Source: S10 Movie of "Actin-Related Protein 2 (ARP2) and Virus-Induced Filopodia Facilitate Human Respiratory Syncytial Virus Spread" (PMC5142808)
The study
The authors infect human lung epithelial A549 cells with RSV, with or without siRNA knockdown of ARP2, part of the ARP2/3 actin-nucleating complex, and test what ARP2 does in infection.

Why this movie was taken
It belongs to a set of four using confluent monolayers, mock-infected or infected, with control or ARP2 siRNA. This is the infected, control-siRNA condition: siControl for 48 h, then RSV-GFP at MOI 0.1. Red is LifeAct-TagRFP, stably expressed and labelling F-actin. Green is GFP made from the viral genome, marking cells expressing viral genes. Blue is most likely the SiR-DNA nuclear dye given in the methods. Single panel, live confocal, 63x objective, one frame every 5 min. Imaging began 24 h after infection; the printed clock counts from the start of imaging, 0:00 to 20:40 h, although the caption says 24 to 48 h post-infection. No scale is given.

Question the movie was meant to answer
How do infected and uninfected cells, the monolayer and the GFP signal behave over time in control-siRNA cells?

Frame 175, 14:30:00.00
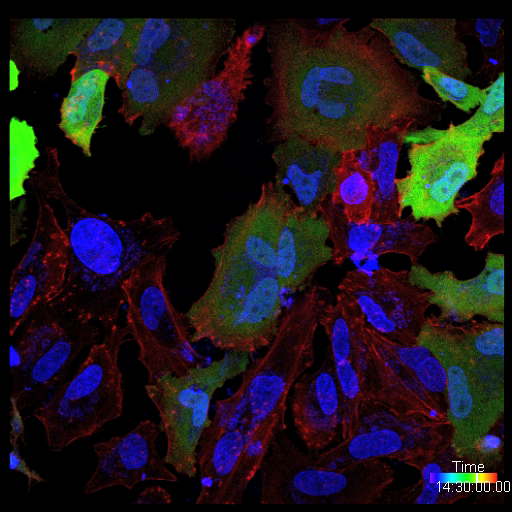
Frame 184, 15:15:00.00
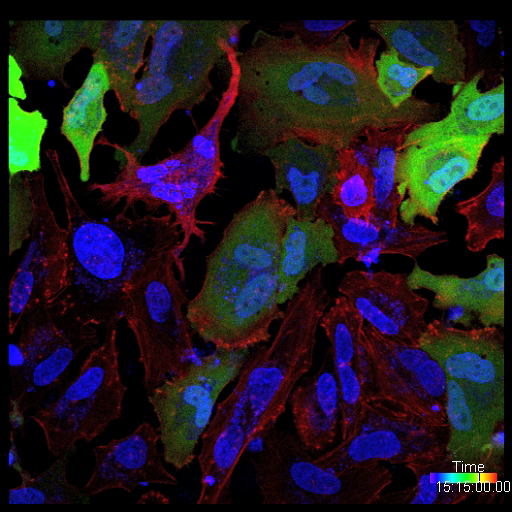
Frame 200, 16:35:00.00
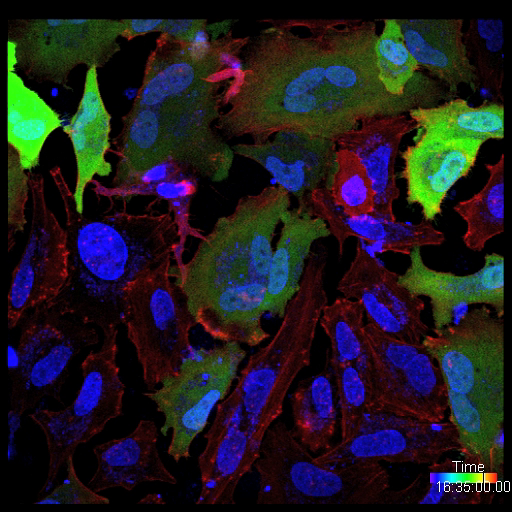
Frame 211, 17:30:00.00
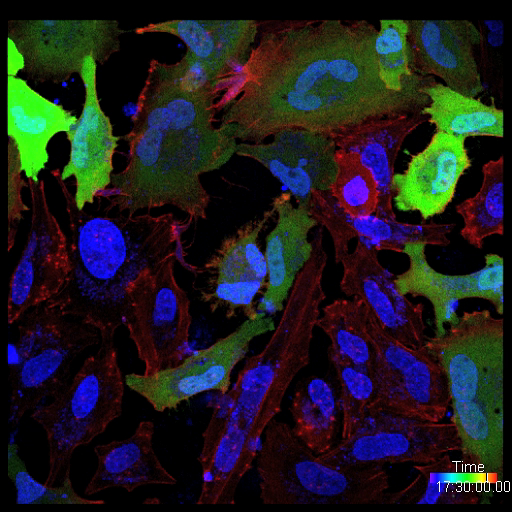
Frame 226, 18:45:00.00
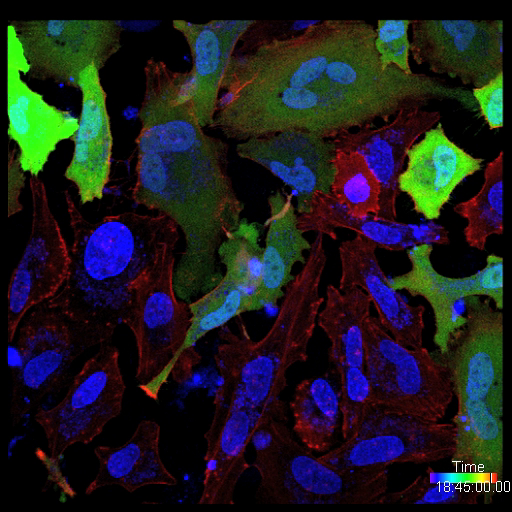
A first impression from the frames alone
One abrupt infected-uninfected fusion, followed by hours of rising GFP in the syncytium. My close-interval notes record the donor's GFP falling by nearly half between 14:10 and 14:20 as a GFP-negative neighbour fills, cytoplasm first and nuclei after. The sheets show the sharp border at 14:10 and a two-nucleus cell afterwards, brightening to the end. RSV F-driven fusion is established, so the value is the timing: one pore opening seen within about 5 min, against many long contacts in the same field that never mix. What licenses this contact is unexplained. F as the cause is inference.

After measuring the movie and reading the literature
Infected lung cell abruptly merges with unlabelled neighbour
After hours side by side, one virus-infected lung cell shared its green protein with a non-green neighbour between two frames five minutes apart, and the merged two-nucleus cell then kept getting brighter for more than six hours.

First, what could not be tested: F as the cause, whether the recipient was uninfected, the moment of pore opening, and GFP conservation. Green in view fell 29% at the event, with the recipient cut by the frame edge.

What is seen is one event. An elongated GFP-positive cell at the lower right of S10 fuses with the GFP-negative cell on its right between frames 171 (14:10) and 172 (14:15). Donor cytoplasm drops from 113 to 66 and then 61 grey levels, while recipient cytoplasm goes from 2 to 46 and then 48. The border disappears, the actin edge that marked it breaks and is gone within about 25 min, and two nuclei sit in one green body to the end. Control cells, registration and frame order are normal.

The nuclei give an internal clock. At frame 172 the cytoplasm is about 90% of the way to its final level, but both nuclei, one losing GFP and one gaining it, are only about 55% of the way; one frame later both are level. Sliding over a neighbour, or new viral expression, would not do this. It fits soluble GFP crossing nuclear pores after the cytoplasms joined (inference).

The cells had been in contact for over four hours, and the recipient was flat for the preceding hour. An earlier small rise in its box, frames 140-146, is probably donor overlap. The syncytium then brightened from a median of 57 to 108 by frame 249, most simply by continued viral expression.

It repeats clearly in 1 of 5 other movies. In S12 a donor falls from 188 to 117 as a neighbour rises from 19 to 103, after one frame of weak filling, which speaks against a single abrupt step as a rule. In S11 (siARP2) a shrinking bright cell collapses and neighbours turn dim green; fusion is likely, lysis not excluded. S5 showed none in sampled frames, mock is uninformative and HPIV3 is unassessed.

RSV syncytia are established, and the paper counts them in fixed cells, with no ARP2 effect. No passage I read times a single event. The nearest opened work, on spike-ACE2, already shows prolonged contacts followed by live fusion; other viral pores pass dye until it equalises. The observation is right and fusion is well supported, but the contrast with 'many' contacts that never mix was measured for only one. A clean example of a known process; interest is modest.

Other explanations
1. Donor slides over or under the neighbour: under 2%. Donor nucleus and outline stay put, and GFP enters the recipient NUCLEUS at the same level.
2. New viral expression in the neighbour: under 1%. It would not halve the donor within 5-10 min.
3. Focus, gain or splice artefact: under 1%. Control cells, blue registration and frame sequence unchanged.
4. Donor lysis with uptake of released GFP: under 2% here (donor stays intact, the measured left neighbour does not gain). A live rival for S11.
5. Narrow bridge or nanotube: about 2%. Possible for the first minutes, but the boundary then disappears over most of the interface.
6. Late completion of division between sisters: under 1%. No division seen in the sampled frames 120-171 and no shared GFP before.

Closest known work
Nearest opened: PMC8104966 (passages): dozens of live SARS-CoV-2 spike/ACE2 fusions, often within minutes of synapse formation, frequently after longer contact. Same: delay in contact, then pore dilation. Differs: transfected spike and ACE2, not RSV infection. What is left as new: only an RSV-infection example with donor, recipient and both nuclei measured.
PMC5142808 (opened): same experiment; end-point counts, no timing of single events.
PMC4711667 (passages): aqueous dye equalises through other viral pores, Ebola GP pores enlarge slowly. Same: content mixing as pore read-out. Differs: small dye, other viruses.
PMC13712803 (passages): end-point RSV-GFP and HPIV3-GFP syncytia including A549; no single-event kinetics in passages read.
PMC3749528 (not opened; abstract opening): F on infected cells fuses them with neighbours.

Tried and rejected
Whole-field scan for abrupt green filling. In S10 above 1,200 px, 1 of 3 hit sites is a stationary filling; frames 61 and 90-91 are bright cells moving or spreading (90-91; 61 from the overview). The detector is not specific: most S5 and S12 hits look like moving cells, and not all were viewed, so further fusions may be missed.
Central neighbours turning dim green in S10 (frames 28-64) rise slowly, 5 to 26, not a jump.
'Many long contacts never mix': measured for 1 contact only, the left neighbour's nucleus at 8-11.5 over frames 100-190, about 7.5 h, before it leaves the box. The green cell above does not equalise but is not in continuous contact. The claim of many is not established.
Nuclear segmentation in a check put the donor seed in the wrong nucleus; those values are discarded.
GFP conservation: came out at 71%, inconclusive because the recipient is truncated.
ARP2 comparison of fusion frequency: not attempted, too few events.

